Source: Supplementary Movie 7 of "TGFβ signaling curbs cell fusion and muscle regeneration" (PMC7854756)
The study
The authors raise or lower TGFβ signalling in cultured mouse primary muscle cells, human muscle cells and regenerating mouse muscle, and ask what it does to cell fusion.

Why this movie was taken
It is the ITD-1 condition of a mixing experiment; companion movies show untreated and TGFβ1-treated cells. ITD-1 is a compound that triggers degradation of the TGFβ receptor TGFBR2. Two populations of mouse primary myoblasts were pre-differentiated separately for 2 days at low density. One carries H2B-GFP (green, nuclei), was treated with ITD-1 and was stained with SiR-Actin (red, F-actin). The other carries membrane tdTomato (shown in blue) and was not treated. They were then mixed 50/50, re-plated at high density and cultured for about 2 more days. Single panel, spinning-disk confocal, ×20, one image every 10 min, during about the last 40 h of culture. No clock is printed. Scale bar probably 200 µm (given for the matching figure; the bar is unlabelled in the frames).

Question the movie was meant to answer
When ITD-1-treated cells are mixed with untreated cells, how do the two populations behave and interact over time, and does any fusion occur within or between them?

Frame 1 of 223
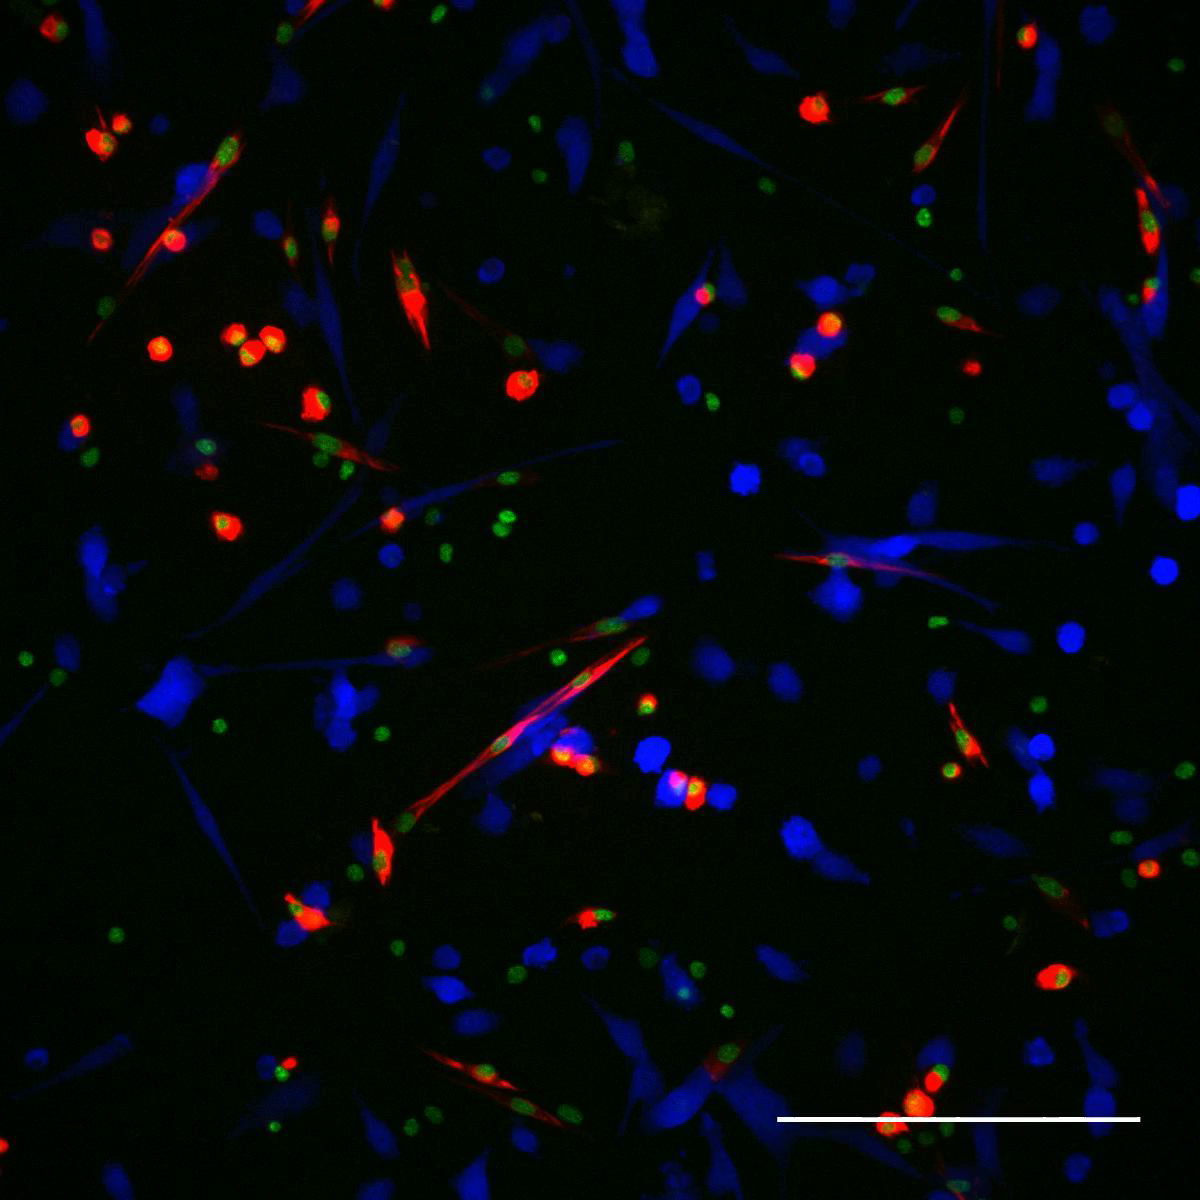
These are mouse myoblasts, two days into differentiation. By this stage such cells have usually left the cell cycle and become fusion-competent myocytes, which migrate, align, adhere, remodel cortical actin and merge membranes through Myomaker and Myomerger to form multinucleated myotubes. TGFβ acts through TGFBR2 and SMAD2/3. ITD-1 removes that receptor, so the experiment asks whether lowering reception in one partner changes how cells fuse with each other or with untreated neighbours. H2B-GFP marks treated nuclei and membrane tdTomato marks untreated cells, so a GFP nucleus that stays and travels within a tdTomato-bearing cell would indicate mixed fusion. SiR-Actin is a weaker lineage marker, because free dye can pass between cells.

The culture is now early and mostly unfused: rounded, apparently single cells of both populations lie intermixed among spindles, with bare substrate between them. Many are probably still spreading after re-plating. Many GFP nuclei show little SiR-Actin, so staining is uneven, and some of these cells may be unhealthy. One long, actin-rich treated cell near the centre holds at least two GFP nuclei and may already be a small myotube, though end-to-end cells could look similar. Several GFP nuclei overlie tdTomato cells, but a single image cannot separate fusion from contact or overlap.

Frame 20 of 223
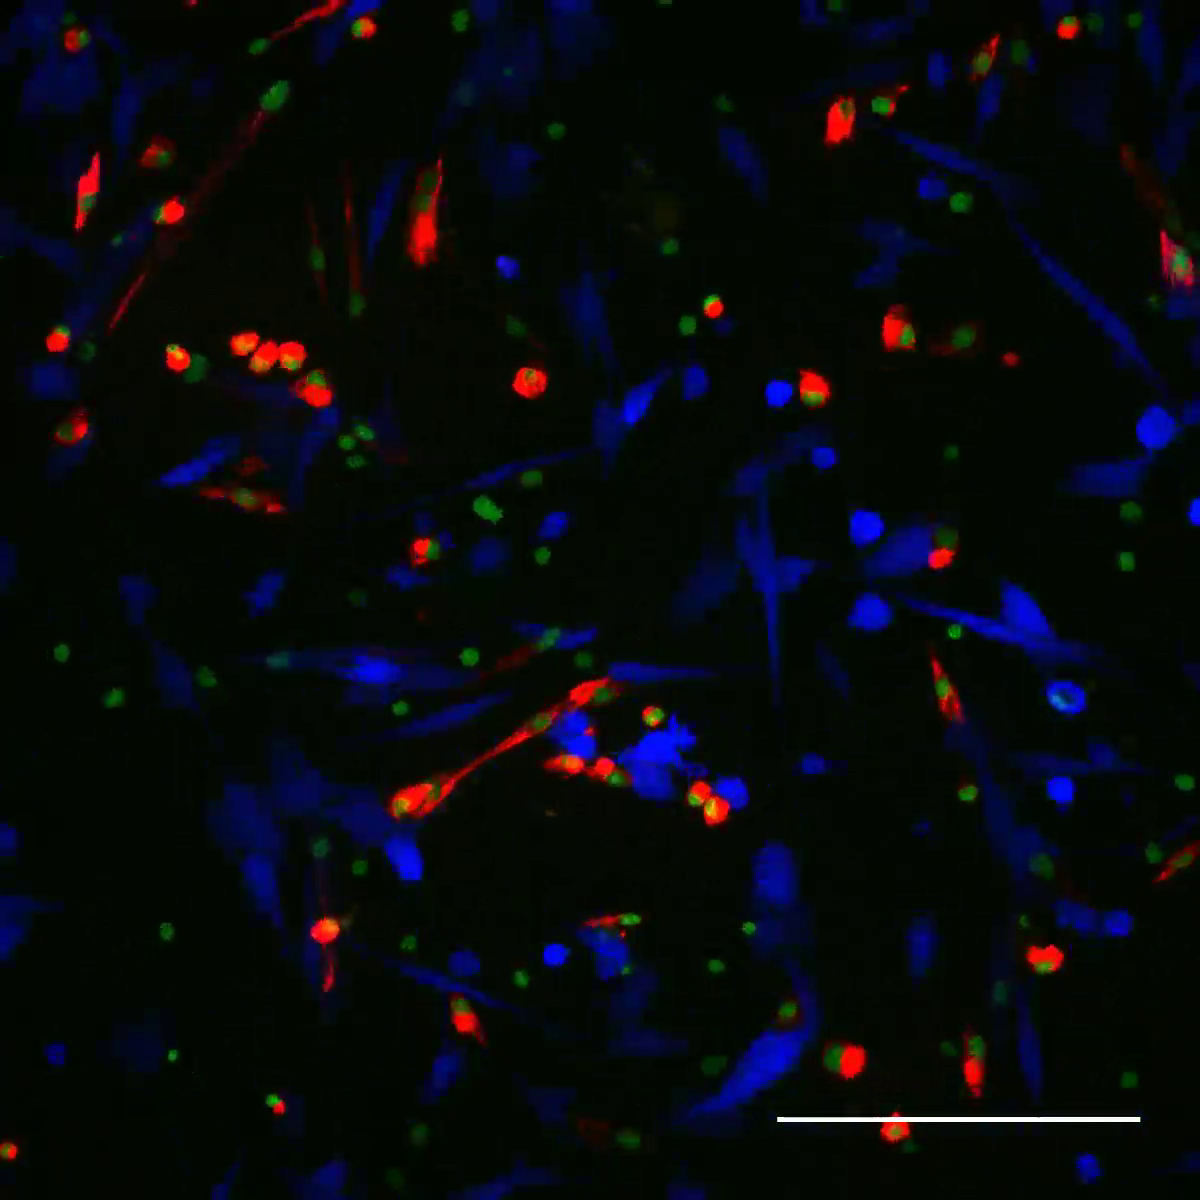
Over about three hours the culture is mainly attaching, spreading and sampling neighbours. Untreated myocytes have flattened and elongated, with fewer tdTomato spheres and more broad or spindle-shaped cells. Many treated cells stay rounded with dense SiR-Actin, including the tight group of four. ITD-1 may not be the cause: the SiR-Actin probe stabilises F-actin, and these cells may simply be less healthy.

Contact alone is not producing fusion. One treated spindle lying along several tdTomato cells retracted within the first hour, rounded up and moved off, keeping its own nucleus and actin. The long central treated cell shortened as its actin gathered at both ends, suggesting contraction or partial detachment. A compact treated neighbour met its lower tip and can no longer be distinguished from it, making this a candidate treated-treated fusion. Elsewhere, a GFP nucleus beside a rounded tdTomato cell now appears ringed by its membrane; overlap or engulfment is as plausible as mixed fusion.

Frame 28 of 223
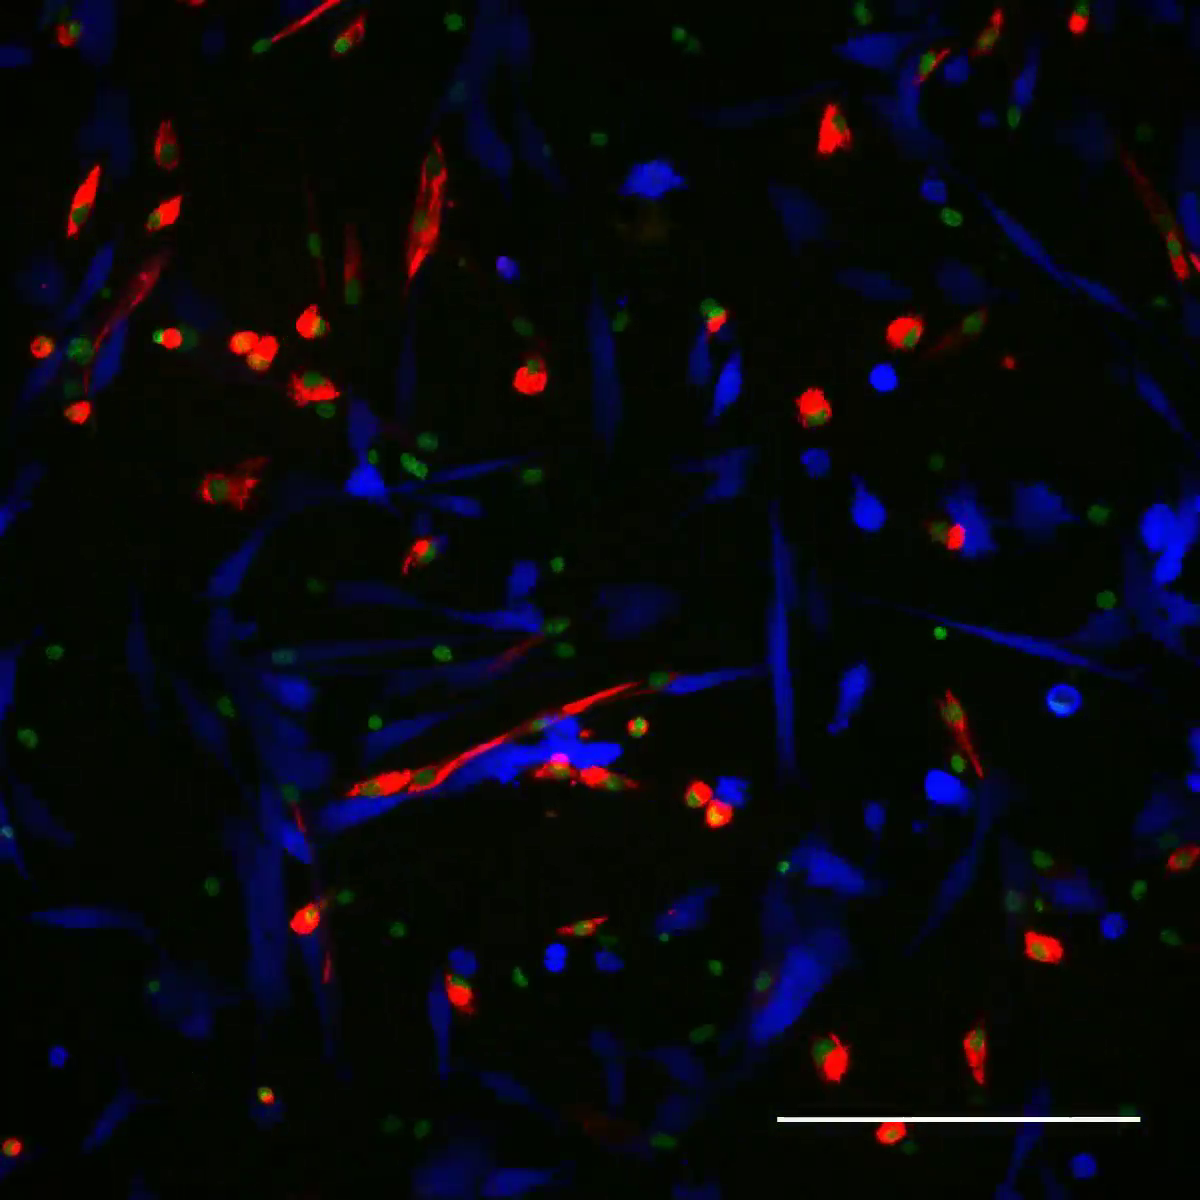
The culture is moving from attachment into alignment, with treated and untreated myocytes lining up together. The long central treated cell has re-extended, its actin drawn from two terminal masses into a slender cable, so the earlier shortening was reversible contraction rather than lasting detachment. Untreated cells have gathered along its flank into a nearly continuous tdTomato band. At its upper end, a GFP nucleus now meets the tip of a tdTomato spindle. Close apposition like this normally precedes fusion, but the band could be fused or abutting cells, and the nucleus may only overlie its neighbour.

Treated cells are also more motile: several rounded ones have become spindles or spread with ragged edges, and one left the group of four, making poor health a weaker explanation for their rounding.

Contacts remain mostly reversible or unproductive. Two untreated cells came side by side and parted, while a treated cell kept its compact actin despite prolonged contact with a tdTomato cell. The ringed GFP candidate stays spherical with little distinct GFP, weakening the fusion reading.

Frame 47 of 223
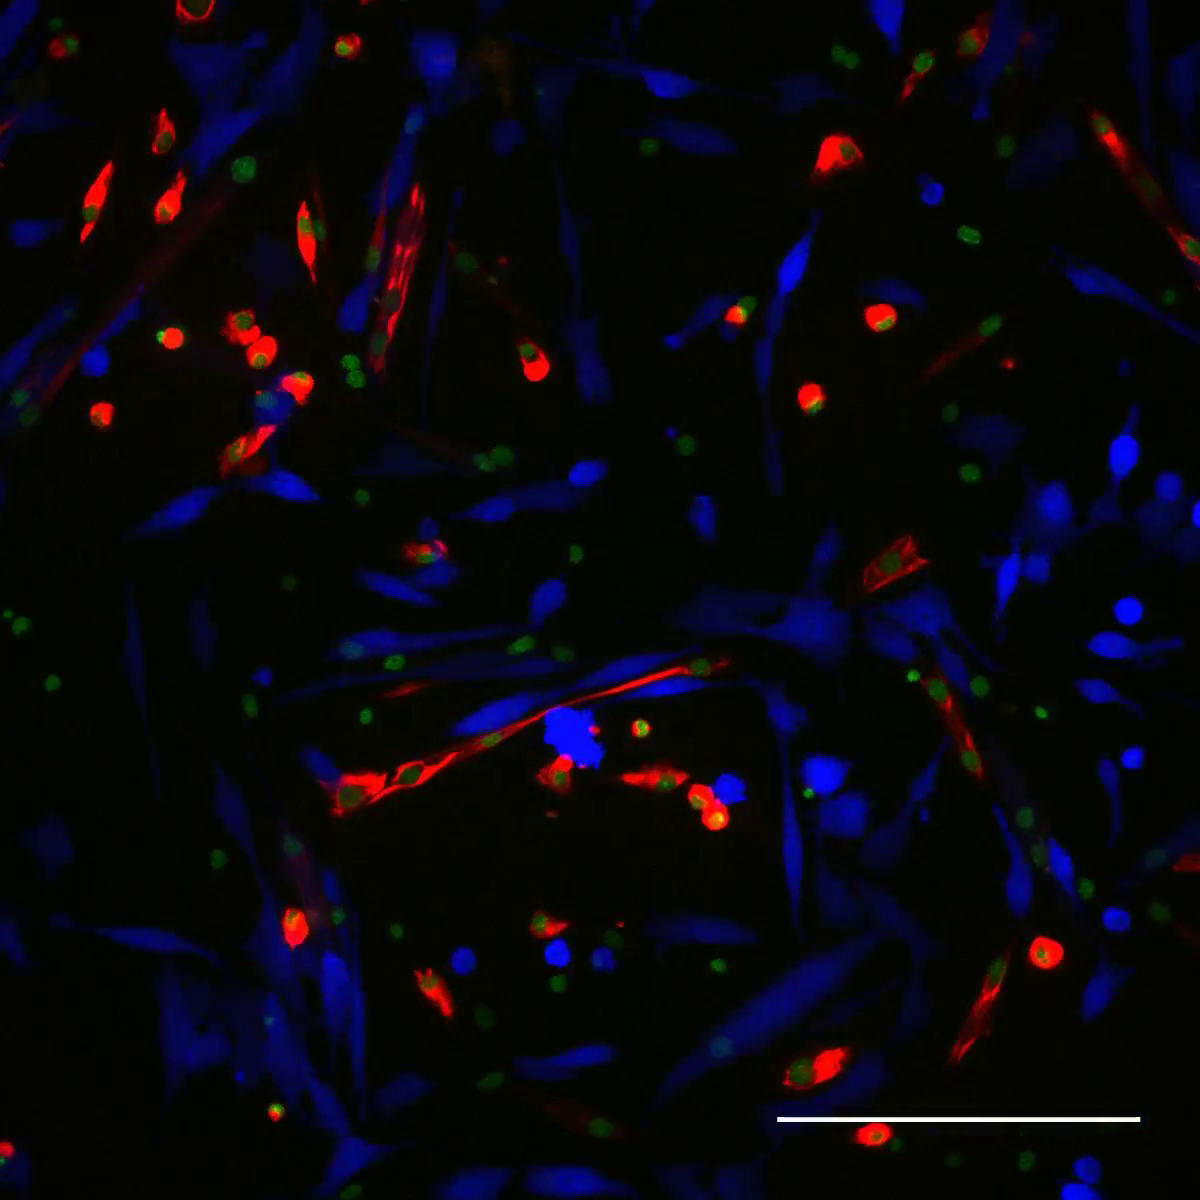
The culture is moving from contact toward alignment and probably its first mixed fusions, while many mixed contacts remain unproductive. The broad lower tdTomato cell gives the clearest case. A treated cell has sat against its edge with its own actin cap; within about an hour early in this interval the cap fades to background, tdTomato comes to surround the GFP nucleus, and the nucleus then stays inside as the cell stretches into a long spindle. Losing a separate actin cortex while gaining the partner's membrane marker fits membrane merger better than chance overlap, though engulfment could look similar.

The long central treated cell now carries its actin cable past the GFP nucleus at its upper tip, so that nucleus probably belongs to a treated cell or treated-treated syncytium, rather than the tdTomato spindle it met earlier. The tdTomato band along its flank has split into separate spindles and a ragged, contracted mass, arguing against a stable fused band.

A rounded treated cell crawled alongside an untreated partner, then spread with actin bundles along its edges and kept its own signal. To its lower right, a treated spindle now has actin around two GFP nuclei, including one that lay at its margin; fusion or overlap could explain this.

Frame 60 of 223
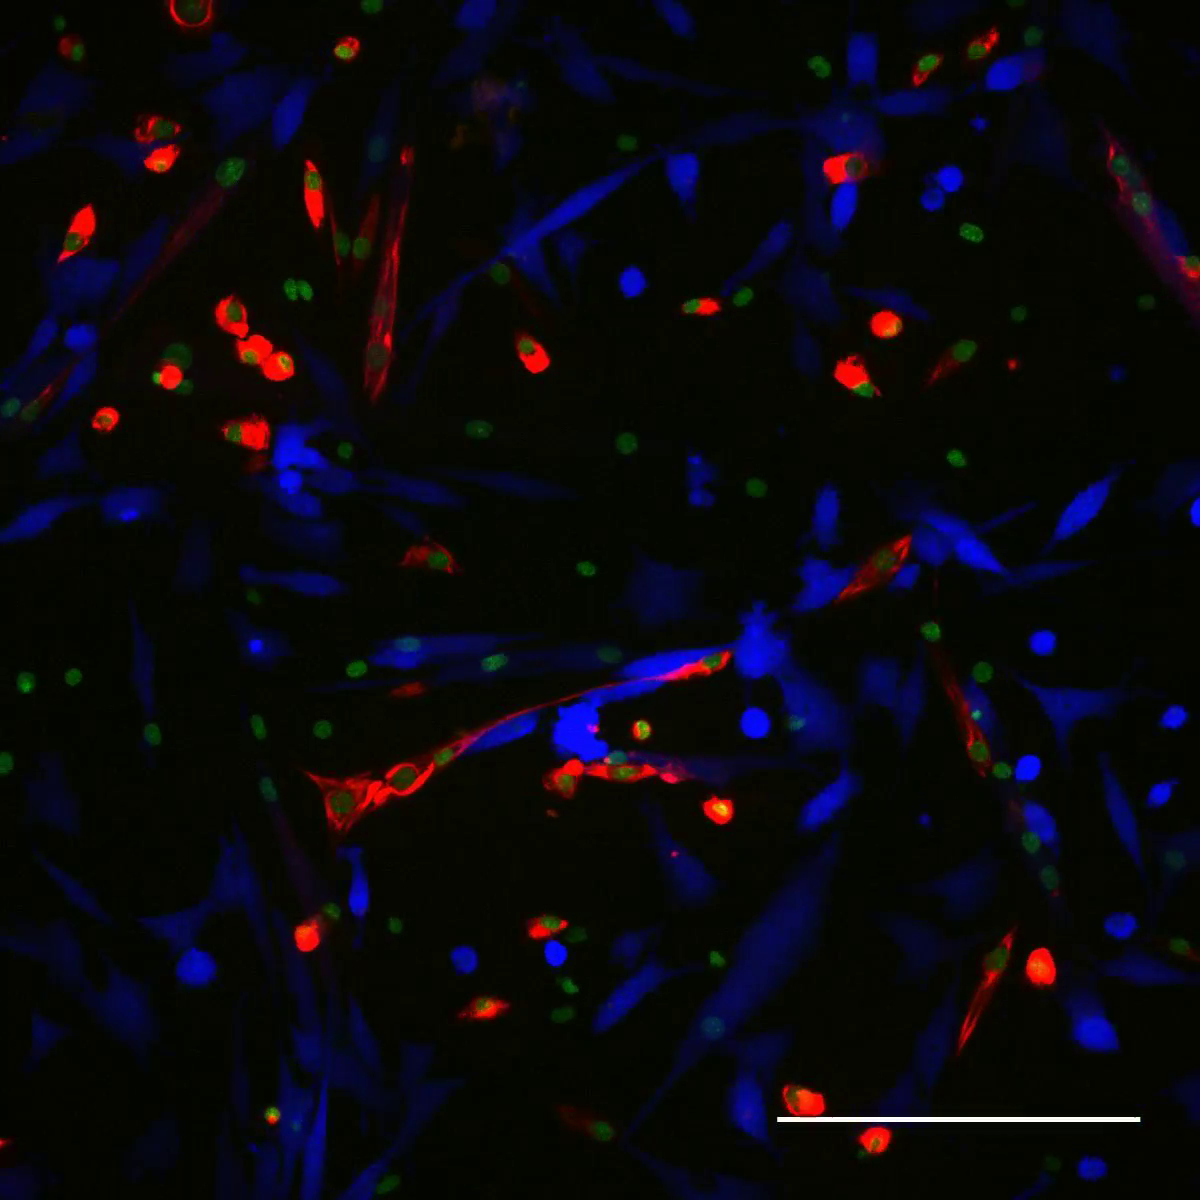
The culture has produced its strongest candidate for fusion between populations. Below the central treated cell, a tdTomato sphere touching two rounded treated cells flattens into a thin sheet within about 20 minutes, as the upper treated cell gains tdTomato signal. Over the next half hour the GFP nucleus slides out of that double-labelled body into the faint tdTomato sheet. It leaves behind a round, actin-rich remnant without an obvious nucleus, which shrinks against the neighbouring treated spindle while the sheet stretches into a long tail. Marker mixing followed by passage of an intact nucleus fits membrane merger far better than overlap, although the merging membranes themselves are not resolved.

The long treated cell at the upper right also gains tdTomato along its length while carrying several GFP nuclei, a second candidate. The GFP nucleus in the broad lower tdTomato spindle stays with it, further strengthening incorporation.

The two-nucleus treated spindle shortens, then re-extends with its nuclei farther apart, compatible with either a small syncytium or two sliding cells. Other mixed contacts still fail: a treated cell in the upper left parted from its tdTomato neighbour. ITD-1-treated cells therefore probably remain fusion-competent with untreated partners, but selectively.

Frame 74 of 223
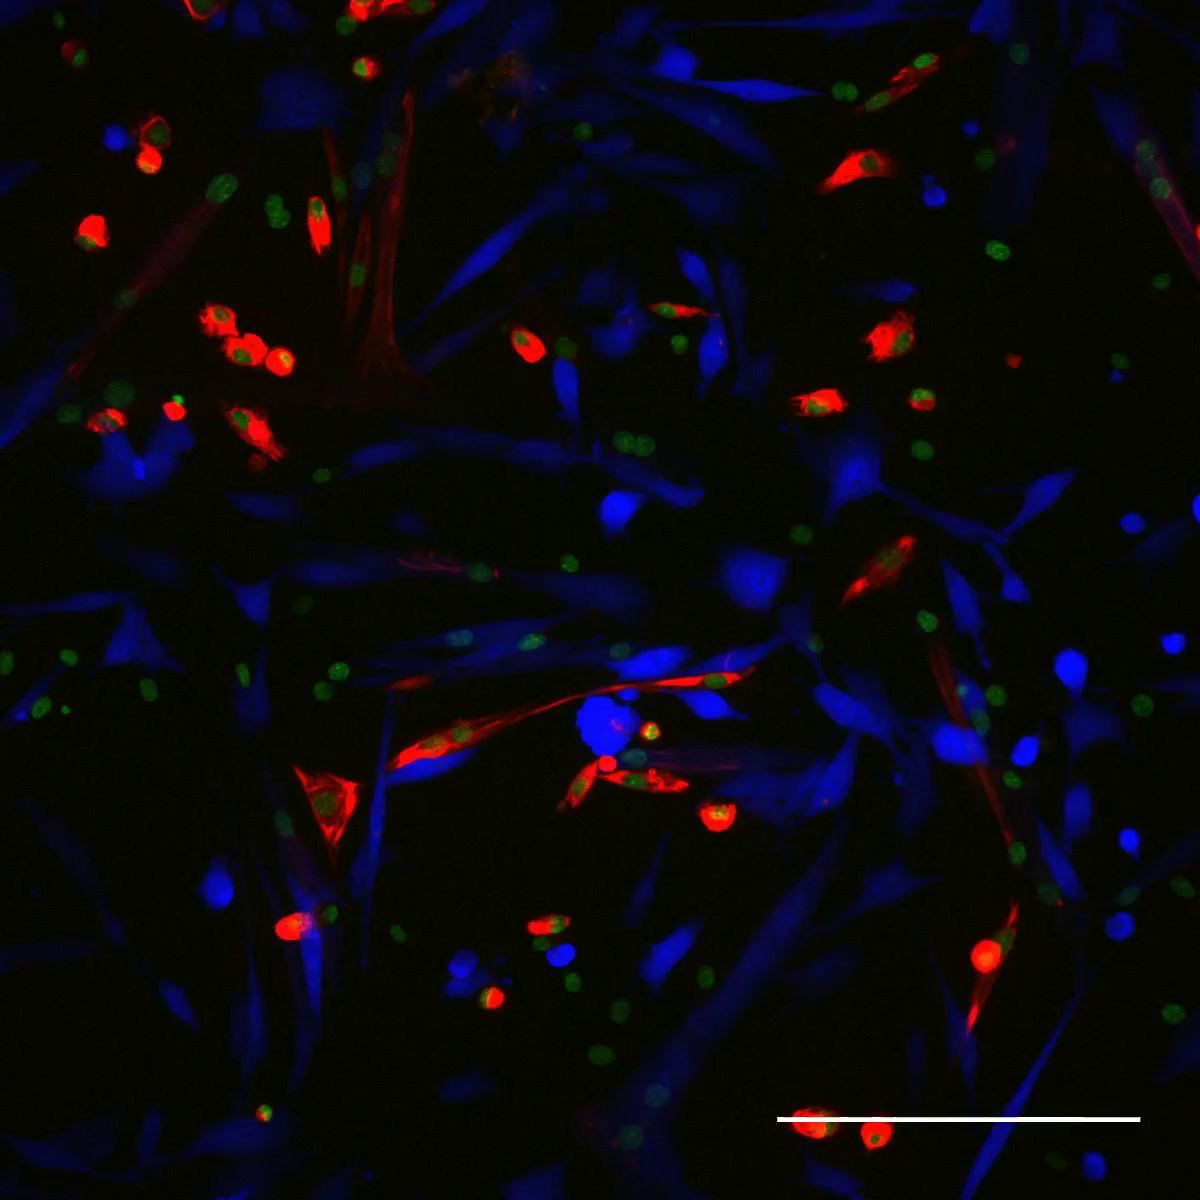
Treated and untreated cells are probably building shared myotubes, while treated cells also show contacts that do not last. The broad lower tdTomato spindle is the best case: its GFP nucleus has shifted along the cell's axis, and the cell has extended over a faintly actin-stained treated cell whose nucleus now lies within its outline. Travel along the axis favours a nucleus moving inside a shared cytoplasm, although overlap remains possible.

The earlier treated-treated candidate at the lower end of the central cell now looks wrong: that end has come away as an intact, triangular cell with its own nucleus, so this was adhesion. Near the lower right, a rounded treated cell met a treated spindle early on and has stayed a distinct bulge for over an hour.

Beside the tdTomato cluster, the two bright treated spindles now stand apart from the faint tdTomato tail, which has its own GFP nucleus and thin actin strands. That supports mixed content in the tail, but not fusion with those spindles. ITD-1 thus appears to permit fusion without making every contact productive.

